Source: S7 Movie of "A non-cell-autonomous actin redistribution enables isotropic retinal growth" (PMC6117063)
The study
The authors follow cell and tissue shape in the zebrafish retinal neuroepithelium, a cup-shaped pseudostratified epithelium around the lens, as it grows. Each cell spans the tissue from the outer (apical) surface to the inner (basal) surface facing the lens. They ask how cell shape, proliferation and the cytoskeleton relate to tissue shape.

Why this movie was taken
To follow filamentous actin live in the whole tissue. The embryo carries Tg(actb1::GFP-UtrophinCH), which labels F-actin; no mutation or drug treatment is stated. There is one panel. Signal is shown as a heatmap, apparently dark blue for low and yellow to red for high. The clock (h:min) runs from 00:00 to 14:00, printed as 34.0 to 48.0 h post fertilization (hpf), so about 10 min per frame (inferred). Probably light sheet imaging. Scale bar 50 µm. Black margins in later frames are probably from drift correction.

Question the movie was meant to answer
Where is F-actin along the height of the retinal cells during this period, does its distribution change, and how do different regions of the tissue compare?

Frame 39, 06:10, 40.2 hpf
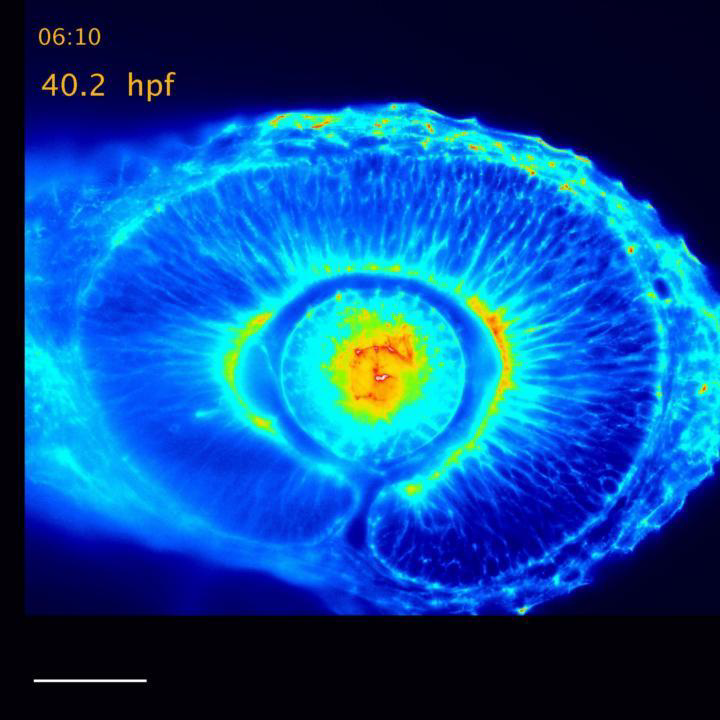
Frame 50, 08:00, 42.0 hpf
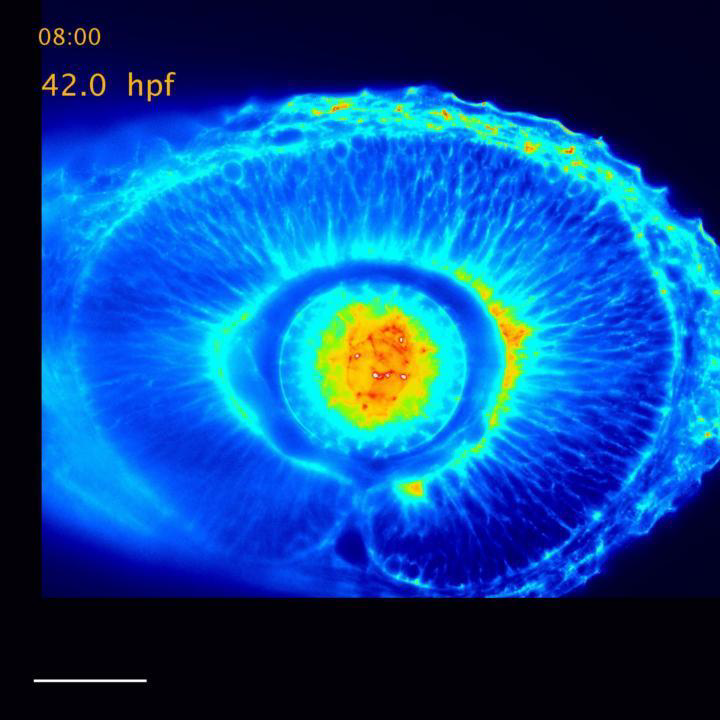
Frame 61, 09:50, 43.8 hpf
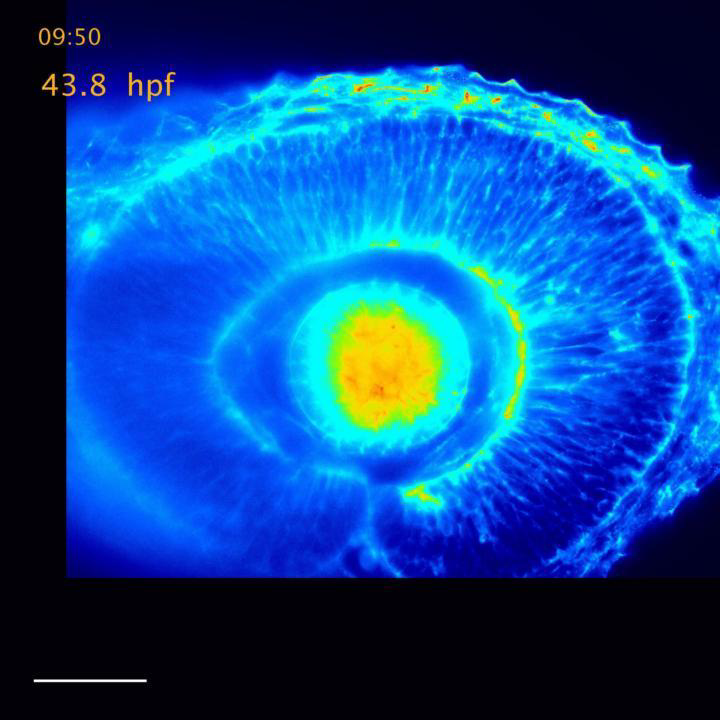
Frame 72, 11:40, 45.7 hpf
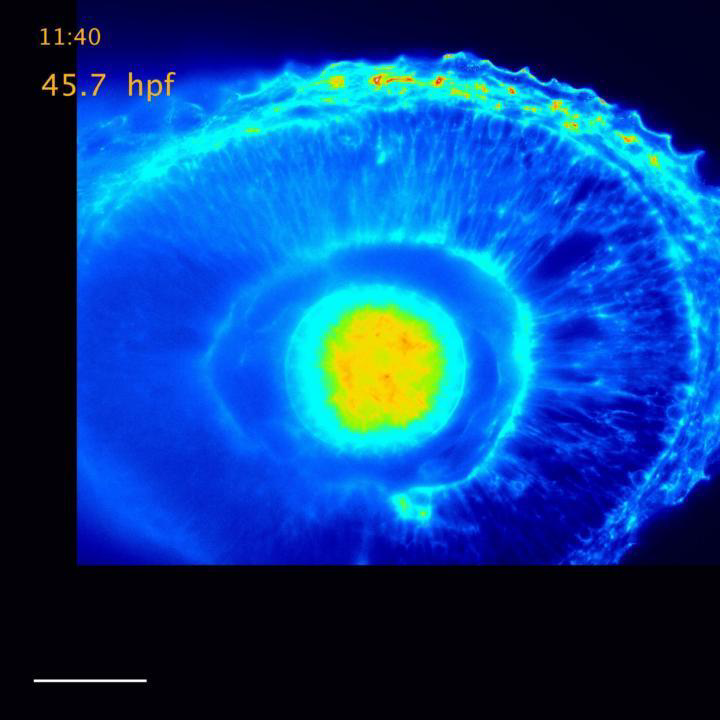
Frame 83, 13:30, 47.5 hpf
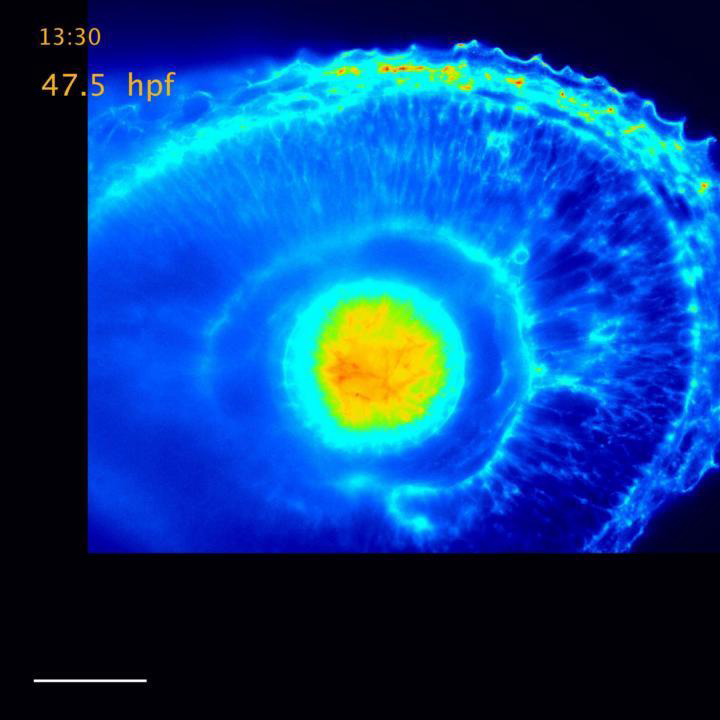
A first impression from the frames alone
A short pulse of compact actin-rich bodies coincides with basal band collapse and appears to spread apically. Seen: two bodies lie near the basal surface at 08:40, an elongated body and a rounded outlined one at 09:10, then several at mid-height and more apical levels at 09:30; few remain by 10:20. Identities cannot be linked between frames, but positions broaden from basal to apical. The bodies begin next to the band as it thins. Established: microglial precursors enter the retina after about 42 hpf. Inference: a cohort may invade when basal actin relaxes, or its passage may disturb basal attachments. Delaminating cells and dying cells being cleared are alternatives.

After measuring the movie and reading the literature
Probable immune cells crawl into embryonic fish retina
In one film of actin in a growing zebrafish eye, cell-sized bright bodies that are probably young immune cells appear in the retina from about 41.5 hours, first near its inner surface and later farther out, loosely around the time the inner actin band begins to fade there, with no evidence that either causes the other.

What could not be tested comes first. This movie has no macrophage or death marker, one plane, one embryo and 10 min steps, so who the bodies are is inferred, and whether they affect the actin band, or it them, is untested. No companion movie is a fair repeat.

The bodies themselves are real. They are rings or elongated shapes about 8-18 µm across that do not belong to the radial pattern of retinal cells. A detector that recovers 97-100% of added blobs finds no comparable body before frame 47; the earlier interior hits inspected were cell-border texture. Shifts are small.

The timing needs correcting. The first body is at 41.5 hpf, 7 frames before the stated window, and bodies continue to the end, so this is the start of an influx more than a short pulse. The basal-first order is visible but weak: 7 of 7 detections at frames 47-57 are in the basal 40% of the wall and 10 of 11 at frames 58-63 are beyond 45%, a split chosen after the fact; the formal trend fails (p = 0.09, 19 detections of few cells). One flank body can be linked moving apically and one ring moving sideways at about 2.3 µm/min. Sideways crawling argues against nuclear migration and delamination.

Microglial precursors are the likeliest identity (about 80%). PMC8651297, with macrophage reporters, shows precursors waiting by the lens and invading through the basement membrane after 42 hpf. Dying cells are the main rival.

The coincidence with the band is loosely right on the flank: five of nine basal-side detections fall at frames 54-57, as the band there starts to fall. But two (frames 47, 49) come before any decline, six of nine meet a band still at 89-100% of its earlier level, and three meet one at 65-83%. Eight of nine precede its final local loss, by 80-210 min. So entry did not have to wait for collapse, while a local effect of passage on the band cannot be excluded. My first test suggested that bodies favour strong-band sites; confined to the sharp part of the image it does not hold (p = 0.07), because blur hides bodies on the left. Earlier band loss there without visible bodies is therefore weak evidence, and fading signal may add to the late fall.

The source paper does not report the bodies; its plot from this sample (Fig 5A) stops at 42 hpf. Microglial entry is already known. What remains is an unproven hint bearing on the barrier idea in PMC8651297. An mpeg1 reporter with F-actin in 3D at 1-2 min would settle it.

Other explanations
1. Dying cells or debris, perhaps inside macrophages, about 10% as the main explanation. For: rings with bright spots. Against: inferred sideways movement (1 ring); source paper calls apoptosis negligible at 20-48 hpf; colonization is normal in p53 morphants.
2. Non-apical mitoses, delaminating or translocating neurons, about 7%. For: rounded outlines; neurogenesis is under way. Against: sideways travel; ganglion cells move basally (established knowledge), opposite to the early cohort.
3. Drift, focus, scaling or noise, about 3%. Against: small shifts; no comparable bodies earlier despite 97-100% recovery.
Link rivals: (a) entry follows relaxation of the band: not excluded for 7 of 9 basal detections, which come at or after the onset of decline within a few frames; weakened by the two earlier ones. (b) passage lowers flank actin: not excluded locally; not a general cause if the earlier above-lens/left loss really occurred without bodies, but blur there prevents that conclusion. (c) both follow neurogenesis and general maturation: favoured by parsimony, untested. Fading label may add to the late fall: skin signal drops from 2.98 (f58) to 2.17 (f70) in display units.

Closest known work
PMC8651297 (eLife 2021, opened) is the nearest. Same: live zebrafish retina; precursors reach the lens-retina space at 30-32 hpf, invade the retina after 42 hpf through the basement membrane and spread throughout by 54 hpf; more than 90% enter through neurogenic tissue. Its discussion proposes that the basal region of progenitors may be a physical barrier. pu.1 morphants without microglia differentiate normally (ath5, zpr1). Differs: mpeg1/mfap4 reporters; the passages I read do not measure basal F-actin. What is left as new is only the unmarked bodies seen against the F-actin band, and the timing of the two.
PMC5538646 (quail; abstract opening only, a check, not opened): microglial entry coinciding with retinal cell death; different species.

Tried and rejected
A loose first threshold caught the band and streaks, so I restricted to u 0.17-0.9 and larger blobs. Lens-centre tracking failed by a coding error; a fixed centre was used. My first band test used 6 basal detections and all angles (78th percentile); it left out f49, f61 and f64 and compared a sharp flank with a blurred left. Redone with all 9 and the flank only, the preference is not significant. Texture contrast at f47-56 is 0.069-0.076 on the left, 0.079-0.098 above the lens and 0.118-0.135 on the flank, so my added-blob test, which did not blur the blobs, overstates detection on the left. Replicates sought in S4, S5 and S6 without success.

